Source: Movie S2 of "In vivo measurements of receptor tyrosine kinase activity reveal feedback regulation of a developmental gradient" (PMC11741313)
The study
The authors tag Drosophila receptor tyrosine kinases at their own gene loci with a reporter called pYtag and film living tissues. In the early syncytial embryo they follow Torso, the receptor that patterns the two ends of the embryo through the Ras/ERK pathway.

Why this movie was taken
To follow Torso over time when signalling downstream of it is blocked. Maternal RNAi depletes Ksr, a scaffold protein needed to pass the signal to ERK; a companion movie shows a wild-type embryo. When tyrosines on the tag attached to Torso are phosphorylated, a green fluorescent protein (Clover-ZtSH2) is recruited to them at the membrane, so local brightness is read as Torso phosphorylation. Intensity is shown in false colour (dark blue low, yellow-white high; bar 205 to 688). Yolk granules are autofluorescent. Single panel: posterior part of one embryo. One frame every 3 min, from nuclear cycle (NC) 11 to NC14; clock in hh:mm, 00:00 to 01:09; NC printed on each frame. Scale bar 50 µm.

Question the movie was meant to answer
With Ksr depleted, where is the Torso reporter signal in the posterior embryo, and does its strength or extent change between NC11 and NC14?

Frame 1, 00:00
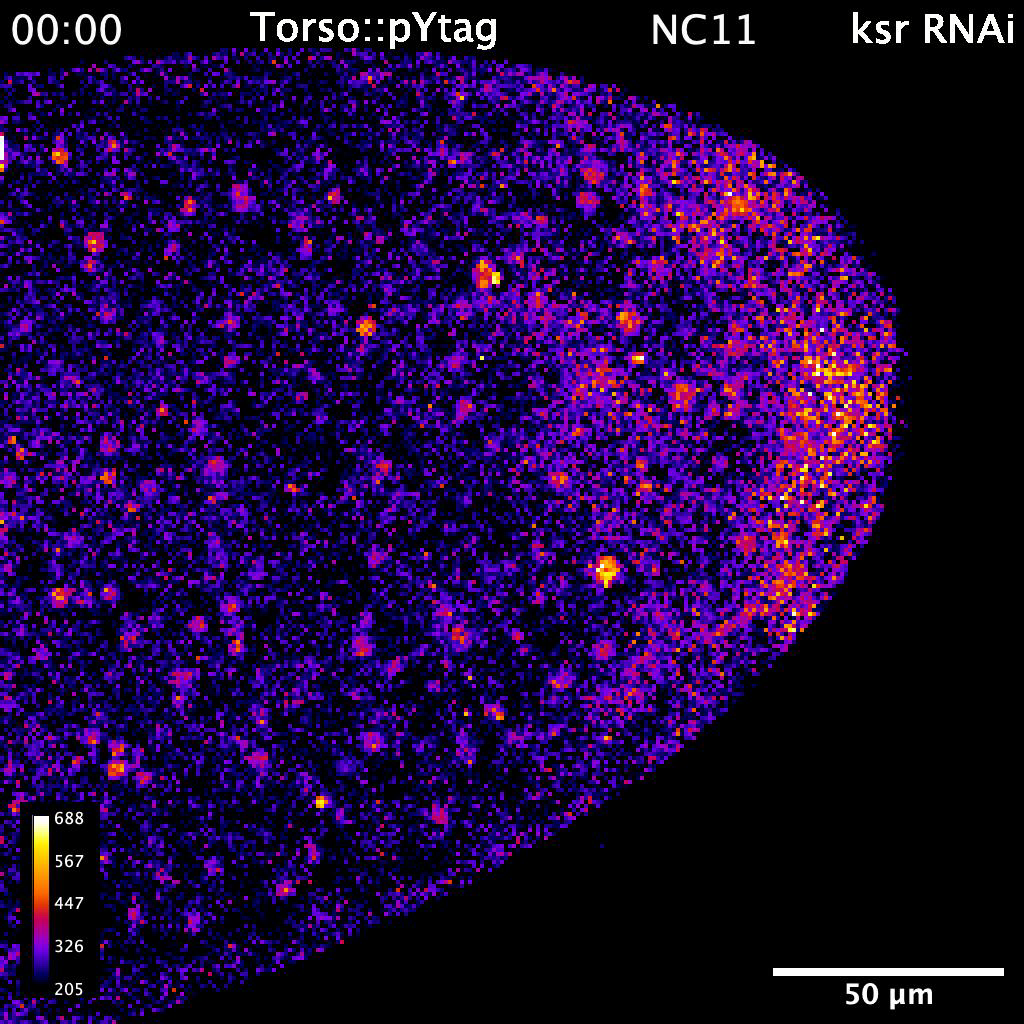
The early Drosophila embryo is a syncytium: nuclei divide in one shared cytoplasm beneath a common plasma membrane. Torso sits in that membrane around the whole embryo, but from other work its ligand, Trunk, becomes active only near the two poles, where Torso-like is localised. Bound Torso phosphorylates itself and signals through Ras, Raf, MEK and ERK, relieving Capicua repression so that terminal genes such as tailless and huckebein switch on. Ksr assists Raf-to-MEK signalling, so depleting it should block ERK activation while leaving ligand and receptor in place. The experiment therefore asks whether Torso phosphorylation depends on feedback from its own pathway.

At NC11, Torso already appears to be phosphorylated at the posterior end: Clover-ZtSH2 is enriched in a cap around the pole and fades along both flanks, while the lateral cortex stays near background. Receptor activation thus does not seem to need normal Ksr. The signal is a grainy zone reaching well inside the surface rather than a crisp membrane line, so unbound reporter in yolk-poor polar cytoplasm, or membrane cut obliquely, may contribute. The scattered spots deeper in are probably autofluorescent yolk, not active receptor. ERK itself is not reported here, so the block is assumed.

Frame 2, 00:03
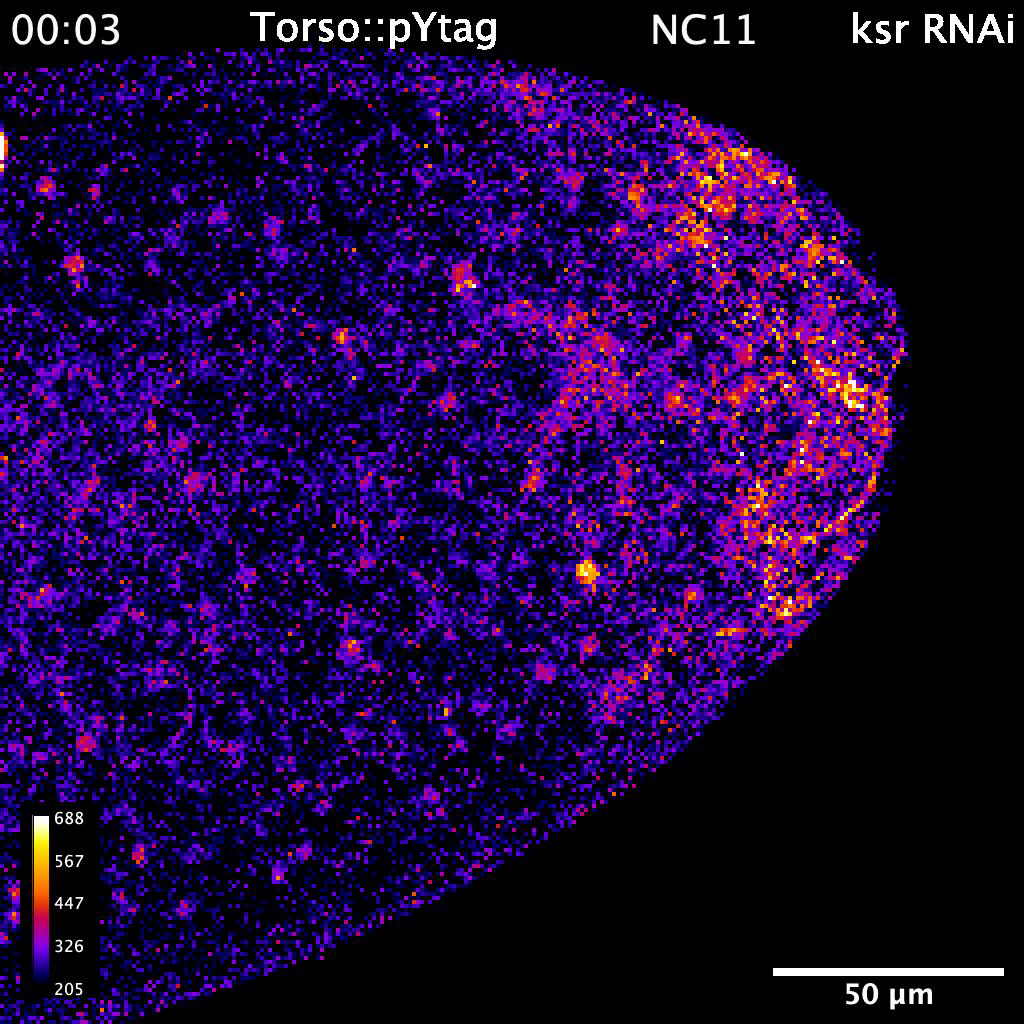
The posterior cortex keeps its zone of Torso phosphorylation, but Clover-ZtSH2 is becoming organised within it. The even, grainy cap at 00:00 has resolved into bright clumps and short curved lines, including one arc just inside the surface beside the pole. Such lines fit reporter on membrane, which strengthens the case for receptor-bound signal. They are probably edges of the furrows and caps that syncytial membrane builds around nuclei, although neither is labelled. Pole cells are less likely sources: in other work they destroy Torso through the ubiquitin-ligase adaptor Germ cell-less (PMC13390627). The zone reaches about as far along the flanks as before and shows no clear overall rise.

A separate hazy patch well inside the embryo persists, more like unbound reporter in yolk-poor cytoplasm than active receptor.

The traceable yolk granules have drifted some 4–5 µm away from the pole while the embryo's outline barely moved, so the interior is streaming. In other work, contraction-driven flows are largest in cycles 4–6 and weaker later (PMC10645513), but in the syncytial blastoderm the nuclei still shift together along the long axis after metaphase and anaphase begin (PMC3813724). Such movement may also redistribute the unbound reporter.

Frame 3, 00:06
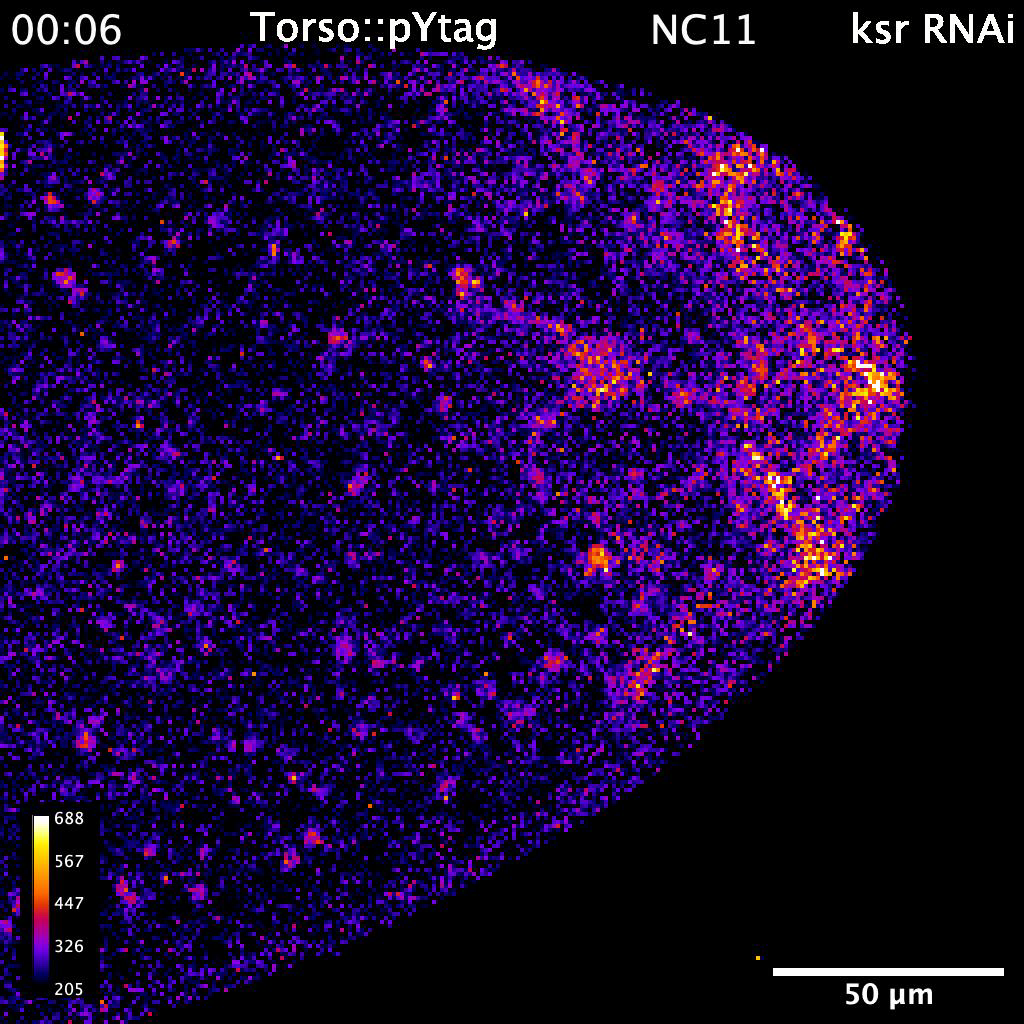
Torso phosphorylation remains confined to the posterior cap, but Clover-ZtSH2 is now drawn into fewer, stronger concentrations: a bright patch at the pole tip, an oblique line beside it, and bands running inward from the flank. The thin arc seen at 00:03 is no longer distinct. Since the zone extends about as far as before, this looks more like reorganisation of membrane and cytoplasm than a spread of receptor activation. The brightest sites may be membrane folded between nuclei, but the inward bands reach about 20 µm. Even metaphase furrows in syncytial embryos are only about 6–9 µm deep (PMC4359736), so oblique cortex or reporter-rich cytoplasm probably contributes.

The deep hazy patch has become compact, with faint arms. This fits a yolk-free island of cytoplasm, perhaps around an internal nucleus.

Streaming away from the pole has largely stopped, and some granules nearest it have shifted 2–4 µm back. The polar outline is smoother too, suggesting that the cortex is relaxing.

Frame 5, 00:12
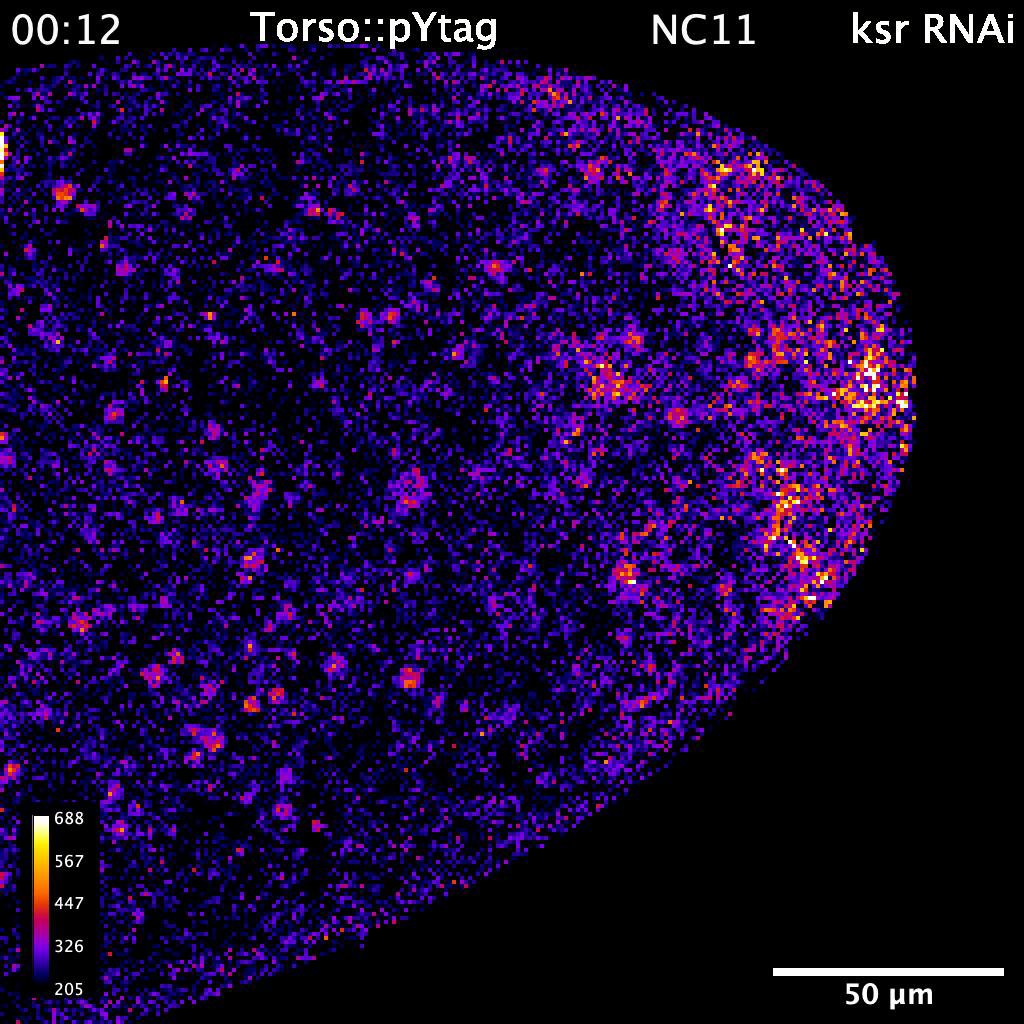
Torso phosphorylation persists at the posterior pole and does not spread. Clover-ZtSH2 stays concentrated at the pole tip and in the oblique cluster beside it, while the weaker bands farther along both flanks fade, mostly after 00:09. The polar signal shows no clear overall rise, so with Ksr depleted, receptor activation looks maintained rather than progressively amplified within NC11. The loss of the inward bands supports a contribution from movable reporter-rich cytoplasm, although membrane leaving the optical plane would look similar.

The interior is also reorganising. Up to 00:09 most yolk granules shift little; by 00:12 many can no longer be matched, and a few near the pole lie roughly 4–6 µm closer to it. This suggests that cytoplasmic flow has resumed, perhaps toward the pole, with some material crossing the plane. The deep island frays and loses its arms over the same interval, as expected for cytoplasm being remodelled by flow rather than a stable site of active Torso.

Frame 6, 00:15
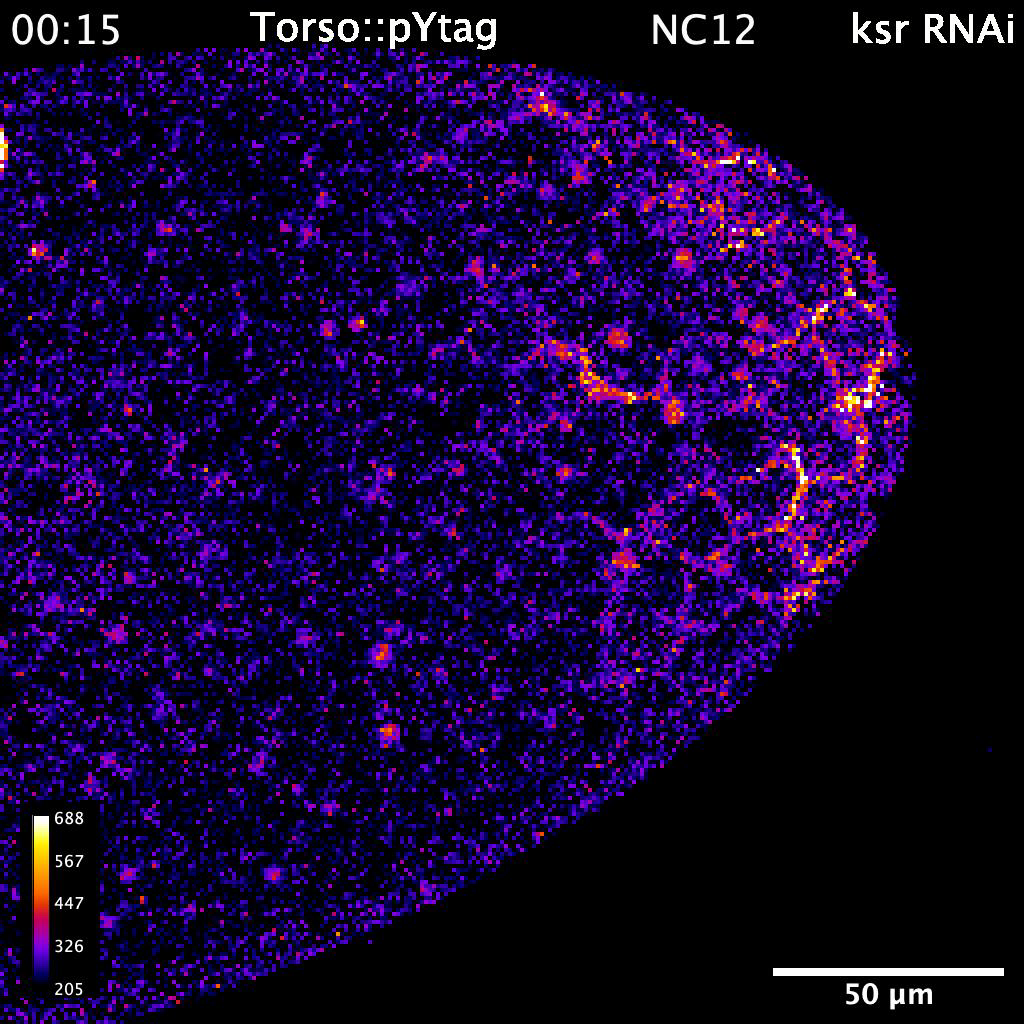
As the embryo enters NC12, phosphorylated Torso resolves onto what looks like membrane: the posterior grain sharpens into thin arcs and partial rings around dark compartments roughly 13–18 µm across. That is about the scale of syncytial nuclear territories, so Clover-ZtSH2 is probably outlining furrows remodelled with the nuclear cycle. The lines are brighter than the earlier grain, but concentrating reporter into thin membrane would do this without more active receptor, and the zone reaches no clearly farther. Activation still persists at the pole without visible spread.

The deep island I took for yolk-free cytoplasm has become a sharp curved line lying roughly 55–80 µm from the pole. It sharpens in the same interval as the polar arcs, so it may instead be membrane, perhaps because the plane grazes the cortex. Cytoplasm squeezed between yolk remains possible.

A recognisable pair of yolk granules moves about 7 µm away from the pole, while those nearer it shift less. Many central granules vanish, suggesting renewed cytoplasmic streaming, partly across the plane.

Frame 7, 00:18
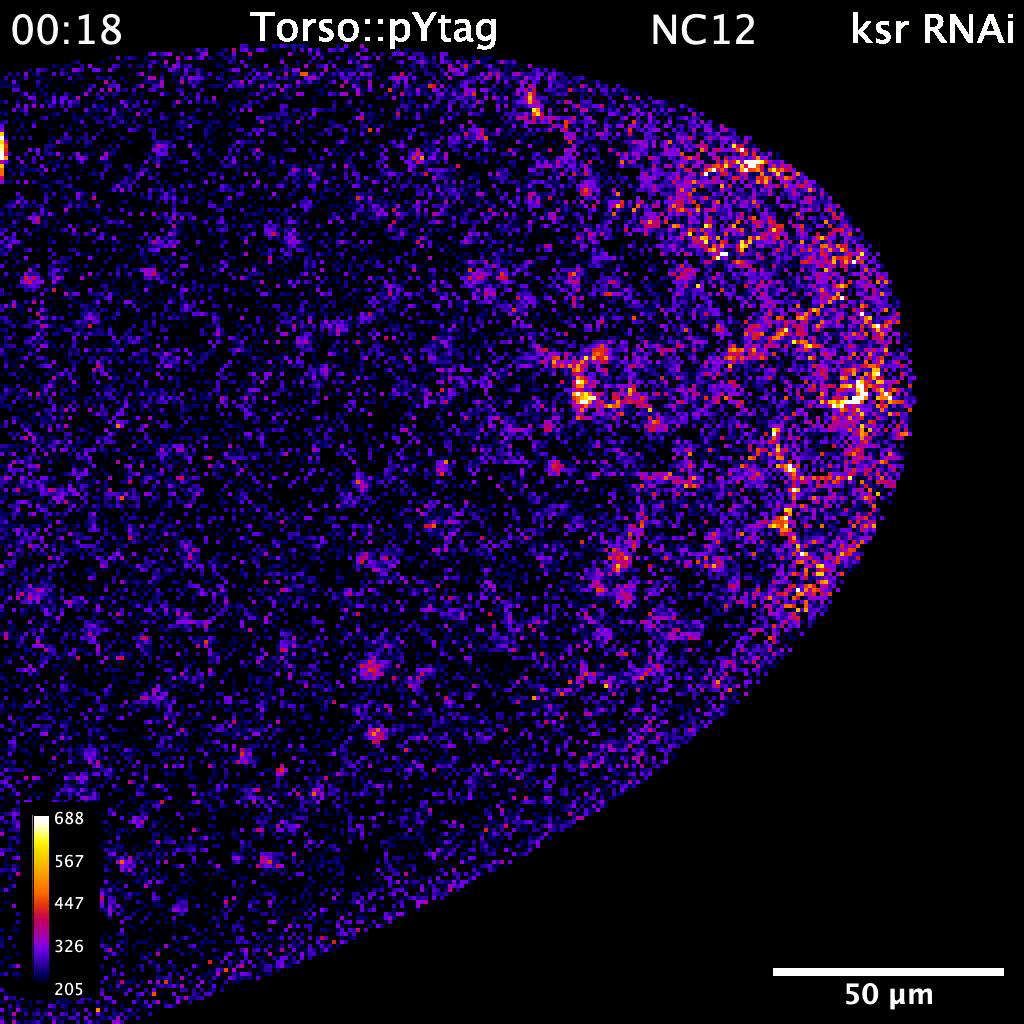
Torso phosphorylation holds at the posterior pole through this part of NC12, while the membrane carrying it seems to be remodelled again. The rings beside the pole are breaking up: the sharp inner arc becomes a thinner, broken line about 3 µm deeper. Clover-ZtSH2 grain fills more of the outer cortex, and the bright pole-tip patch persists. Farther along one flank, broken arcs now partly enclose a compartment roughly 19 µm across. Reporter shifting between folds and surface, or membrane tilting through the plane, could explain this without new receptor activation; the zone reaches no farther along the flanks.

The deep curved line drifts about 3 µm away from the pole together with neighbouring yolk granules, and its new branch ends at what is probably one of them. Because the polar arc shifts inward by a similar amount, moving with the yolk does not tell membrane from reporter-rich cytoplasm squeezed between granules; the line's identity stays open. The granule pair followed earlier has slowed to about 2–3 µm, so streaming away from the pole appears to be waning.

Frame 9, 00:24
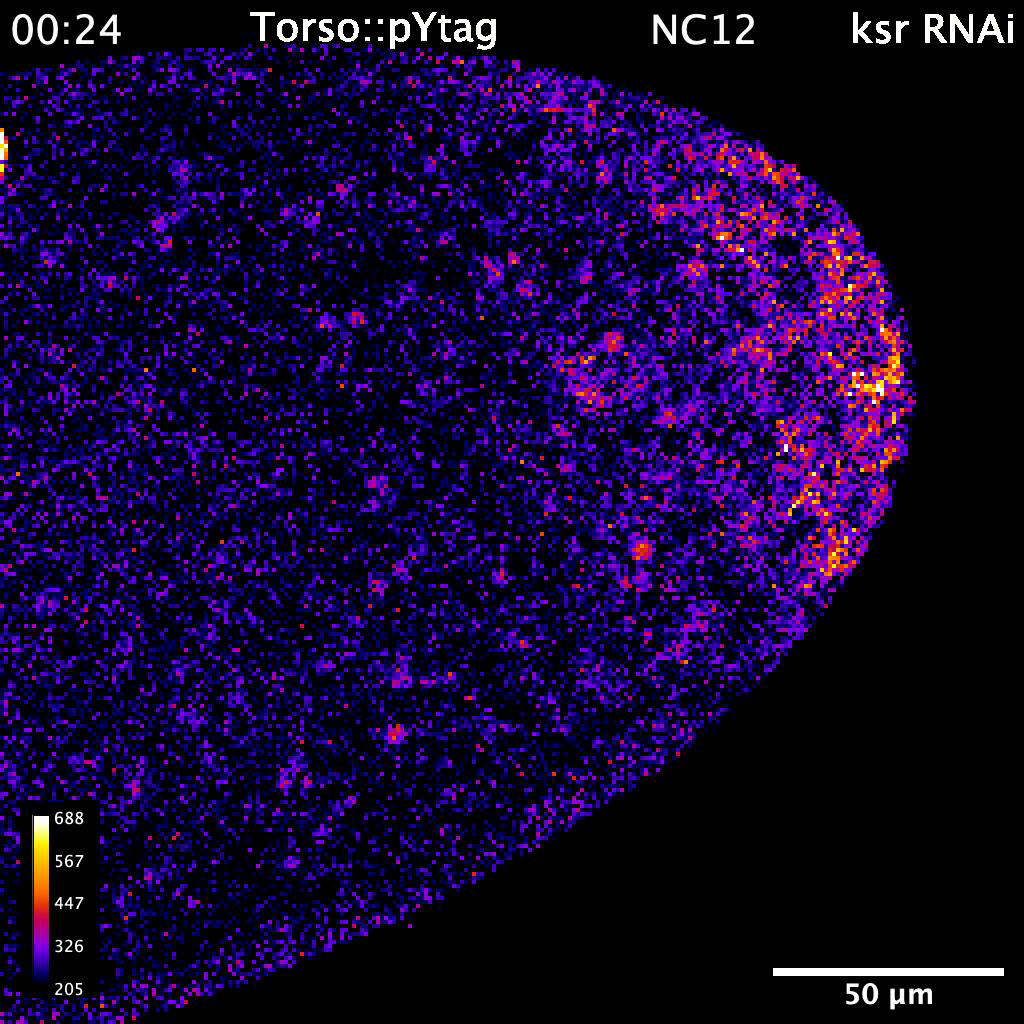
Torso phosphorylation holds at the posterior pole through this part of NC12, but its fine pattern dissolves. The thin arcs inside the surface thin out by 00:21 and break into short pieces by 00:24, while Clover-ZtSH2 grain fills the polar cap, recalling its NC11 appearance at 00:00. Brightness persists at the tip and beside it, and the zone spreads no farther along the flanks. This looks more like reporter being redistributed than new or lost receptor activation. In other work syncytial furrows regress from anaphase and their material returns to caps over the nuclei (PMC4359736), which could give this late-cycle change; membrane tilting out of the plane could contribute.

The deep curved line fades over the same minutes, then blurs into a hazy patch about 20 µm across, while the granule at its edge stays compact. Dissolving in step with the polar arcs would fit another stretch of the same furrow membrane, but reporter-rich cytoplasm loosening between yolk remains possible.

Traceable granules barely move until 00:21, then shift about 2–4 µm toward the pole, so streaming has reversed. This flow may help disperse the deep reporter.

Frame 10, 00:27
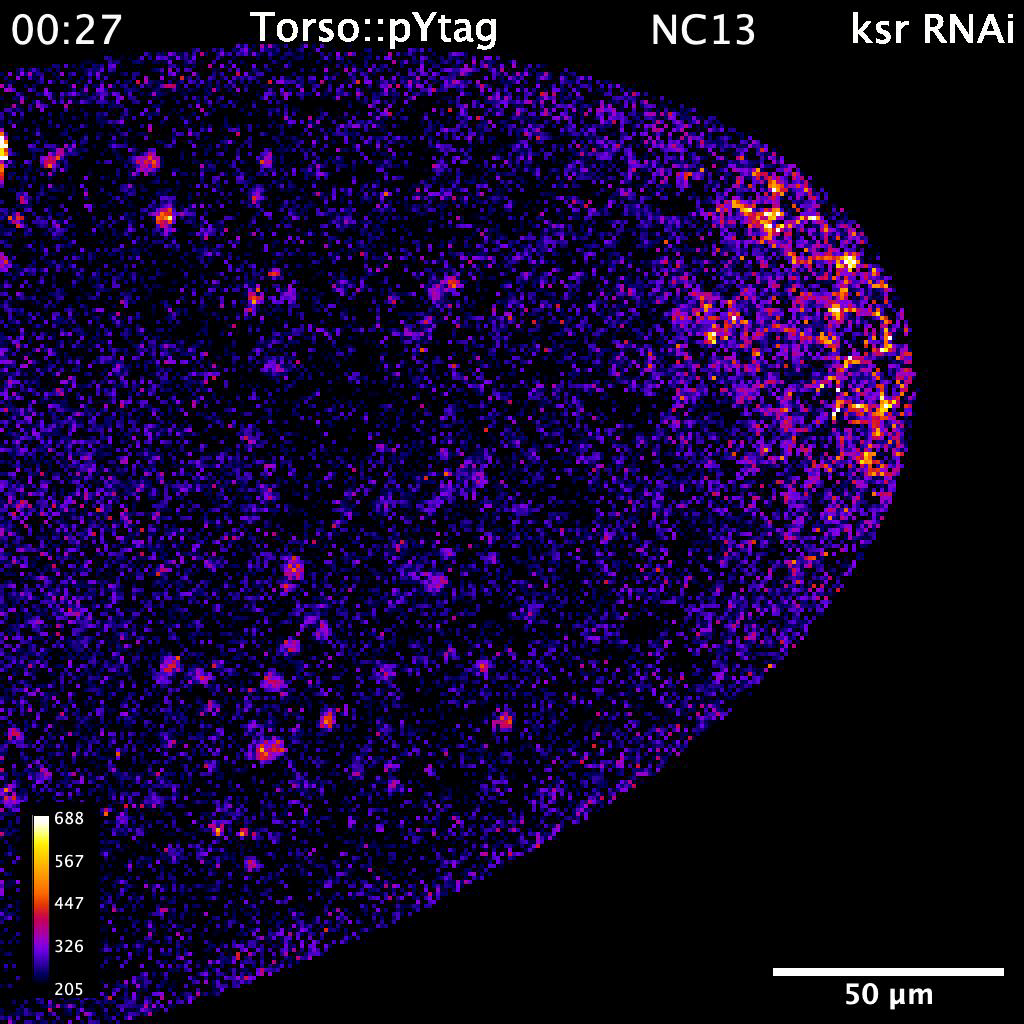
As the embryo enters NC13, Clover-ZtSH2 again resolves from diffuse grain into sharp lines, as it did on entering NC12. This recurrence supports membrane remodelling with each nuclear cycle. The broken mesh at the pole now encloses compartments roughly 9–11 µm across, smaller than in NC12, as expected if nuclei have divided and share the cortex more tightly. The lines are brighter, but the grain between them thins, so concentration onto membrane explains this without more Torso phosphorylation.

The active zone does not spread. One flank loses its bright signal beyond about 30 µm from the pole, whereas at 00:24 it still reached roughly 50 µm, while the other keeps a strong cluster. Because the outline barely moves, membrane or reporter-rich cytoplasm leaving the plane is likelier than local receptor shutdown.

The deep hazy patch is gone, and another lies about 42–45 µm from the pole, perhaps the same material carried poleward. Most yolk granules cannot be matched, suggesting strong streaming, partly across the plane, around this division.

